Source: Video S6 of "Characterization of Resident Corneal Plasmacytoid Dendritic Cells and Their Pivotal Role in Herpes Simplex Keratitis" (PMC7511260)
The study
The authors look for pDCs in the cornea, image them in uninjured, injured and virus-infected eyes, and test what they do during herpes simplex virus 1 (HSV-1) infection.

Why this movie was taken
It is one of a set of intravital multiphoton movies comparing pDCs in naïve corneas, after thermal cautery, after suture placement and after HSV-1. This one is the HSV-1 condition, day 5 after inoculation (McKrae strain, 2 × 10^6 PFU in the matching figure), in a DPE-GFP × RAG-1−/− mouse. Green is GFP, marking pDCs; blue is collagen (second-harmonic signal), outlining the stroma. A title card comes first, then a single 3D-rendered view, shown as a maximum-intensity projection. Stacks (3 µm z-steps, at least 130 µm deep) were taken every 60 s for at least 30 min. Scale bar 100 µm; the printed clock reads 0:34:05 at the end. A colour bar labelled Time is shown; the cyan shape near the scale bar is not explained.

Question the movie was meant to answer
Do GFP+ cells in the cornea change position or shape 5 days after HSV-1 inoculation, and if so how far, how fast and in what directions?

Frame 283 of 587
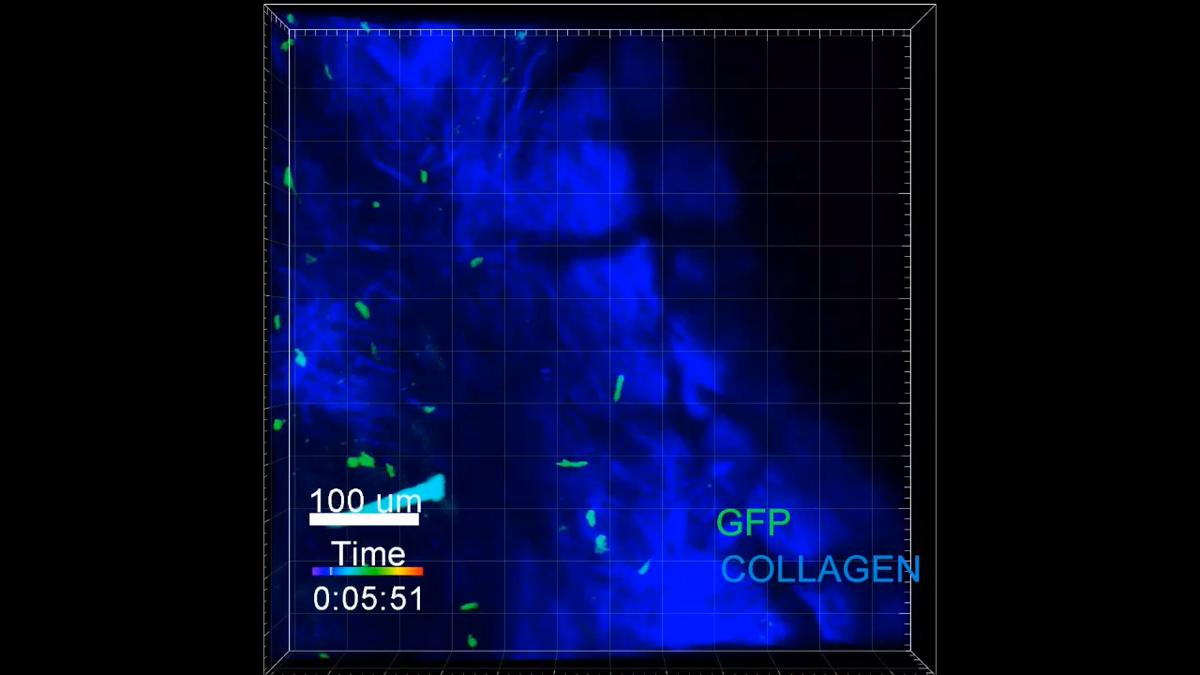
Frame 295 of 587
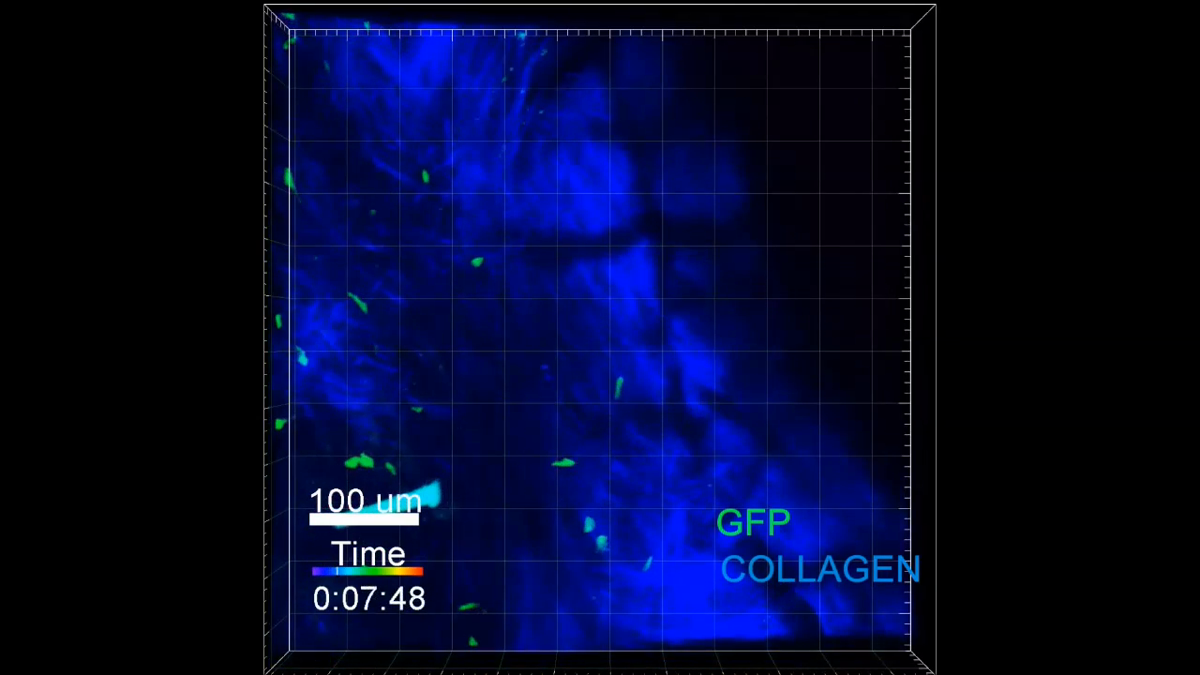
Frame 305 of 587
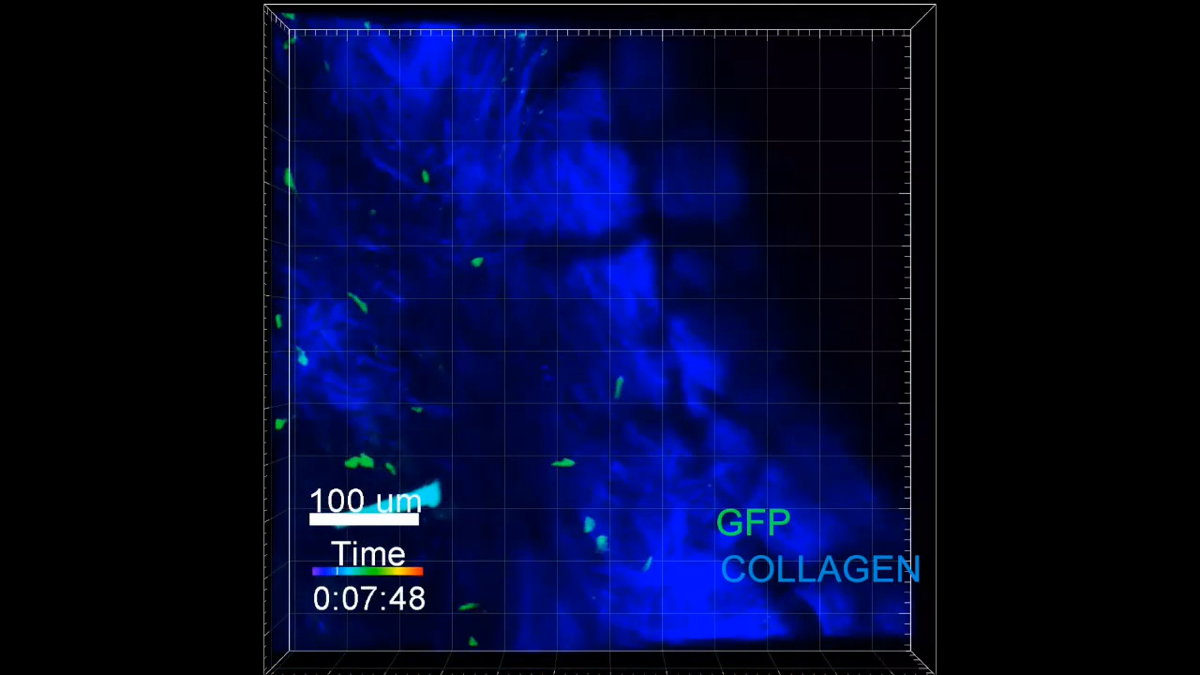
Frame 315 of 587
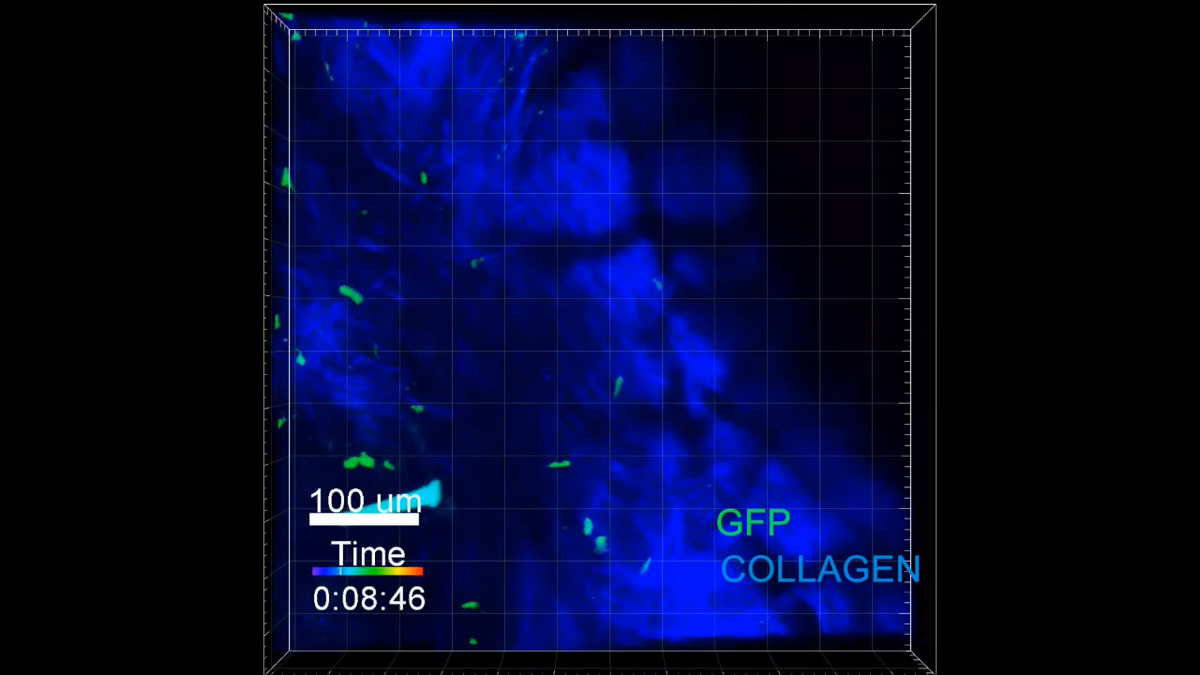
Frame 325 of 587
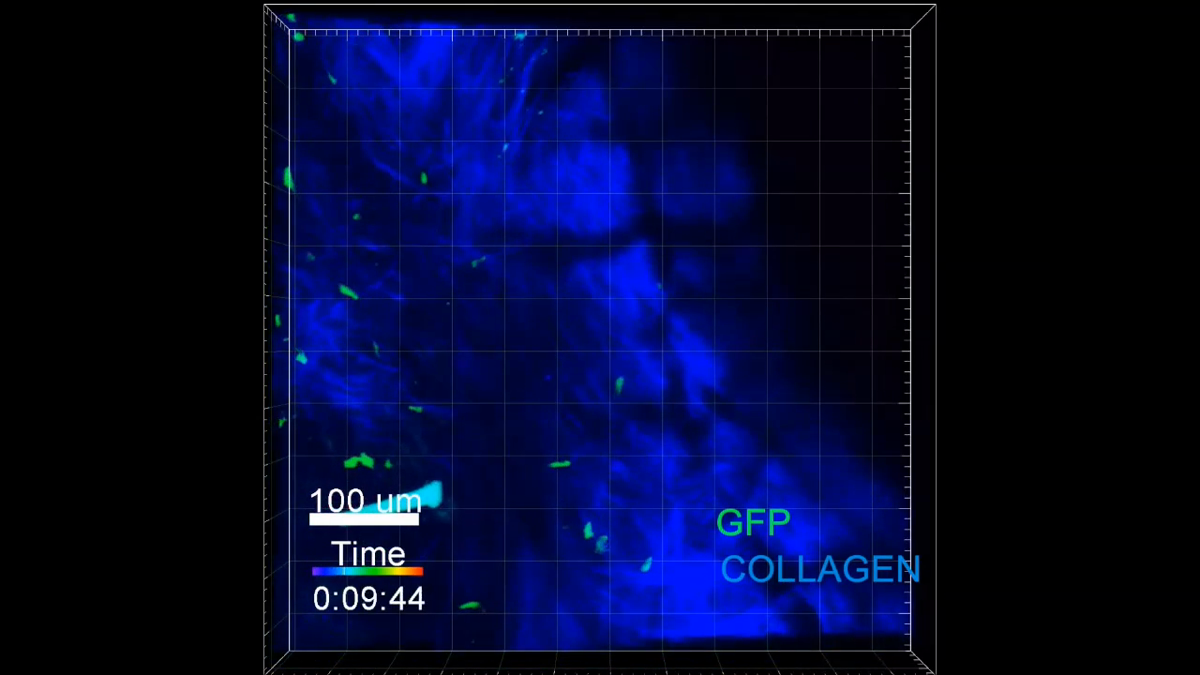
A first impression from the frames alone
One pDC shuttles along a single line: out, back, and out again. Seen: from 5:51 the cell runs about 42 µm outward by 16:30, returns about 35 µm along nearly the same line, stalls, then slides about 12 µm outward again by 32:08. It thins or elongates before several advances. Neighbours and the large inert object move only 1-3 µm, so lateral drift does not explain it. Established: leukocytes crawl by front extension and rear contraction, and can be guided by confinement. Inference: repeated reversal on one line looks more like back-and-forth search on a physical track (lamellar gap, nerve, old cell path) than ascent of a stable chemokine gradient. Net displacement would make this cell look almost immobile, so standard displacement statistics would hide the behaviour.

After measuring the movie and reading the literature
Immune cells run back and forth on lines
In a herpes-infected mouse cornea, a spindle-shaped immune cell crawls about 40 micrometres out, returns along almost the same line and sets out again, and the paper's own figure already traces a neighbouring cell going out and back.

What could not be tested comes first. The movie is a projection, so paths in depth, and any nerve or collagen gap beneath them, are unknown. A random-walk comparison was made for one cell only, chosen by eye.

What is seen is solid. A spindle-shaped plasmacytoid dendritic cell (pDC) in an HSV-1-infected cornea advances 44 µm, returns 35 µm and advances 22 µm again, with 98% of its positional variance on one axis. It is one unbroken object throughout, and the one large field shift falls before this episode. The first reader's first two distances hold; the third was too small. The claim that the cell thins before advancing is weak, and with a net displacement of 28 µm it would not look immobile.

It is not alone. Of four cells that moved at least 15 µm and could be followed, three double back: this one, a second rocking over 25 µm near-horizontally, and a third going about 75 µm near-vertically and about 50 µm back. The fourth does not. The third cell merges briefly with a stationary neighbour and is lost in several time points, so its continuity leans on the paper's own track. The lines point in different directions, which fits poorly with drift or one shared gradient.

The likeliest cause is ordinary crawling confined to one axis by the stroma, with spontaneous reversals. That is inference. Shuffling the cell's own steps gives such linearity in about 1% of trials, but its low directionality is ordinary, appearing in 40%. Purposeful search is untested.

In the other movies most moving tracks do not retrace: 5 of 19 pass after cautery, 3 of 24 after suture and 0 of 3 in the naive eye. Only one, a cautery cell that also pivots, was clear by eye. This gives no support for infection specificity and counts against a general habit of inflamed-cornea pDCs.

The source paper settles novelty. The HSV-1 row of Figure 2A matches a crop of this movie by eye, and its representative track is the third cell, drawn out and back on nearly one line with a short displacement arrow. The suture row also doubles back. The passages read do not discuss reversal, but they report speed and meandering index beside displacement. A related study of conventional dendritic cells in the cornea reports similarly low meandering indices, and reversal of amoeboid cells in channels is known.

What remains new is only the measurement of one more such cell. The finding is real, ordinary and already drawn in the paper.

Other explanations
1. Isotropic correlated walk that looks linear by chance: about 18%. For: cell picked by eye, ordinary net/path. Against: 1.2% linearity tail and two more linear cells, which were not themselves tested against a null.
2. Following a nerve, vessel, lymphatic or earlier cell's trail: about 10%. No such structure is labelled here. For or against: no evidence.
3. Shifting or competing chemical cues: about 5%. Not excluded; different axes fit poorly.
4. Drift, breathing or identity swap for the reported cell: about 2%. Neighbours move about 2 µm and the blob is unbroken.

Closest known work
Nearest: PMC7511260 (source, opened): Fig 2A plots out-and-back movement of another pDC, apparently in this same movie. Left as new: only a measurement of one further cell (including a second outward run) and words for what is drawn; no new phenomenon.
PMC7227427 (opened, passages): intravital multiphoton of corneal conventional DCs in dry eye, meandering index 0.17-0.30 (this cell 0.25, in 2D). Same tissue and low directionality; different DC type, no shuttling in passages read, nerve contact did not change the index.
PMC4262208 (opened, passages): Dictyostelium in narrow channels move persistently and reverse after collisions. Same principle; not tissue, not pDCs.
PMC3197633 (opened, passages): immune cells in sutured cornea, about 9 µm/min; no retracing in passages read.
PMC8161367 (opened, passages): review of DCs crawling and patrolling in lymphatic capillaries; different compartment.
PMC9648966 (not opened; abstract): pDC arrest in malaria bone marrow.

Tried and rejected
Phase correlation for drift locked onto grid lines; replaced by two reference cells. Collagen window matching was noisy, with some windows failing outright. The first segmentation masked the lower-right cells near the caption; recovered in checks.
The automatic test passed 4 of 5 moving tracks in the main movie, but two of these are marginal (backtrack 12-14 µm) and similarly placed tracks had ranges of only 8-12 µm once the early field shift was left out; I do not count them. That test did not register the Fig 2A cell among the listed tracks. 
Infection-specific shuttling: not supported; one cautery cell does something similar, but 0 of 3 moving naive tracks is too few to say anything about resting eyes.
'Almost immobile by net displacement': not borne out; net is 28 µm in the window and 20 µm overall. 'Neighbours move only 1-3 µm': true of the reference cells, false of at least two others.

